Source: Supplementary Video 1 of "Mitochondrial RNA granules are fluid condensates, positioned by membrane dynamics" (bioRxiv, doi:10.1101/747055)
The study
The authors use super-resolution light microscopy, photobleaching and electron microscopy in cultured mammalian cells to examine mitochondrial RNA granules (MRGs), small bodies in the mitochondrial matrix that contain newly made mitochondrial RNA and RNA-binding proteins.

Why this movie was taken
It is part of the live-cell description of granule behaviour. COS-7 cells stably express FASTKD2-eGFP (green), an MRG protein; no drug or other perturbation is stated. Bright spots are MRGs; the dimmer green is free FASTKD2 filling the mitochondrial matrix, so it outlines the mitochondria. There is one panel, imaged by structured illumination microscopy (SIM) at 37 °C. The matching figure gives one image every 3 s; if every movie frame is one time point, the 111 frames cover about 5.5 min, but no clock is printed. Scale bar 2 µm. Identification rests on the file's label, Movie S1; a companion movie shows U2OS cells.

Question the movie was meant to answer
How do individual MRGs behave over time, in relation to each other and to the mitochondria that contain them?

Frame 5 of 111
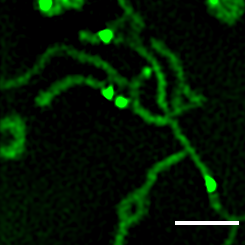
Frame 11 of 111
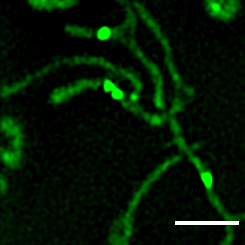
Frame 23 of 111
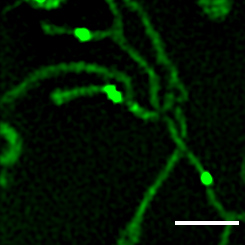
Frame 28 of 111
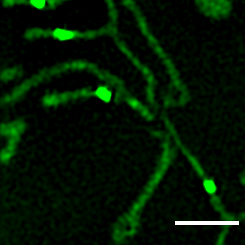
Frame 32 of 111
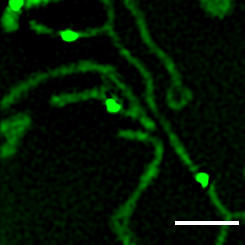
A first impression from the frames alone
Coalescence has a long two-lobed stage, then a fairly quick loss of the waist. The frames show the pair touching from about frame 9 but still clearly two-lobed through about frame 20; at frame 16 the lobes look more distinct than at frame 13. The waist then disappears over about frames 21-27. Simple droplet coalescence should fill the neck fastest at first and then slow down, so a long plateau followed by shortening suggests a barrier that gives way. Inference: the granules may first dock across unfused inner membranes, with inner-membrane fusion acting as the gate; a stiff surface or RNA network is an alternative. The time course would then report mitochondrial fusion more than granule viscosity. Rotation of the pair could imitate the late step.

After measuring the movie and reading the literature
Paired RNA granules linger before merging
In two of two movies, each showing one fusion chosen by the authors, two RNA granules inside mitochondria keep a waisted, two-lobed outline for about ten frames and then round into one spot, but whether they touch during the wait, and what makes them wait, cannot be told.

Mitochondrial RNA granules are called fluid because two can become one. The question is whether they do so in one smooth motion or pause as a pair.

What could not be tested comes first. Neither movie has a membrane marker or a matrix-mixing signal, S1 is heavily clipped, and the attempt to decide whether the granules touch came out undecided. The cause of any pause is therefore open.

What is seen, in two of two events: the outline stays waisted for about ten frames and then rounds. In S1 the waist stalls over frames 9-20 at three intensity thresholds and fills over frames 20-28, and it does not return in the outline through frame 89. In S2, another cell type with little clipping, outline and valley both prefer a late step near frames 14-16. Single granules do not show such waists.

Several measurements weaken the first reader's version. The distance between lobes in S1 falls in most windows tried, and if the approach frames are included a smooth curve fits it as well. At a lower threshold the granules look joined by frame 7, with an early rise before the stall. In S2 the pair looks almost merged at frame 2, then reopens. 'A long two-lobed stage, then loss of the waist' stands for outline shape; a flat plateau in every measure does not.

Contact is undecidable. With plausible blur, touching granules of about 320-350 nm and smaller granules with a gap of about 120-150 nm reproduce the data about equally. So the reader's clock, starting at first contact, cannot be set. Nor can seconds be trusted: figure labels, legends and frame numbers disagree for both movies.

Is inner-membrane fusion the gate? S1 permits it: the granules meet at tubule ends and the network rearranges around the merger. S2, one of two events, speaks against it as a general rule, because the pair appears to sit in a single tubule with similar matrix on both sides; a septum is not excluded. The paper's own CLEM shows distinct granules without a membrane between them, though in fission-blocked cells, so a granule-based barrier is possible. Cristae or anchoring are also possible. None is shown.

The paper displays these shapes in Fig. 2e and Supplementary Fig. 7a without analysing their timing. The nearest work opened, on nucleoids (PMC5595809), already reports pairing without mixing inside one mitochondrion. What is left is a modest addition: a measured two-stage outline change in two selected fusions, and a caution against reading granule viscosity from these movies.

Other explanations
1. ORDINARY APPROACH AND COALESCENCE, NO SPECIAL PAUSE (about 20%). For: line or exponential fits S1 separation as well when frames 5-8 are included. Against: outline shape and, in S2, valley prefer a late step.
2. INNER-MEMBRANE FUSION BETWEEN TWO MITOCHONDRIA AS GATE, the reader's idea (about 15% as a general account; S1 alone perhaps 30%). For: S1 granules meet at apparent tubule ends and tubules rearrange about frames 26-32; the paper links 12 of 16 fusions with remodelling, 4 of 16 without. Against, 1 of 2 events: in S2 the pair appears to lie in one tubule throughout, with similar matrix signal either side in frames 5-11 (60-76 v 64-75). That does not exclude a septum. In S1 the side-to-side ratio ran 0.64-1.79, contaminated, and tests nothing.
3. What might cause the pause (subdivision of the best explanation, not separable here): (a) anchoring or cristae between granules: Fig. 3a CLEM shows cristae between two MRGs of one mitochondrion, but these look roughly 1 µm apart; (b) stiff surface or RNA network: Fig. 4e shows distinct MRGs in a cristae-free space without a visible membrane between them, so unfused neighbours need no membrane, in Drp1-K38A cells. FRAP half-time 6.5 s shows protein exchange, not fluidity of the RNA core.
4. ROTATION, FOCUS, SATURATION (about 10%). For: S1 frame 16, S2 frame 2, heavy clipping in S1. Against: waist ratio stays at or above 0.91 in frames 27-89; fitted total changes only 85 to 82; S2 has only 10-34 clipped pixels in frames 1-20; the authors' profiles also go from two peaks to one.

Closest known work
Nearest: PMC5595809 (opened). Nucleoids in the same mitochondrion attach, move together and detach, independently of mitochondrial fission and fusion, without mixing TFAM. Same: prolonged pairing of matrix nucleoprotein bodies. Different: nucleoids, and no merger. Left as new: a measured waisted stage that ends in merger, for RNA granules, in two events.
PMC11788481 (opened): simulations of kinetically arrested condensate merger. Same: barrier to merging. Different: theory only.
PMC8514506 (opened): in vitro droplet fusion time depends on shear relaxation. Different: micrometre droplets in traps.
PMC8431320 (opened): review of the published study; passages read give no staged fusion.
PMC8613291 (abstract only): chromatin slows nucleolar coalescence.
The published Nat Cell Biol version was not readable, so it is unchecked.

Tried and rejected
Claim of separated granules: withdrawn after the forward model fitted touching and gapped pairs alike; the first simulation gave valleys too low at 350 nm for 140-200 nm spheres at 120-160 nm blur, which already spoke against a gap. Claim of flat separation: dropped as window-dependent. S1 outline at threshold 180 fitted from frame 7 prefers an exponential (to frame 40) or line (to frame 32), because frames 7-8 are more deeply waisted. S2 outline length was inconclusive; a line fits frames 7-27 best. S1 matrix brightness was contaminated. The first lower-right control locked on the scale bar and was rerun with the bar masked. Printed times cannot be used as a clock.

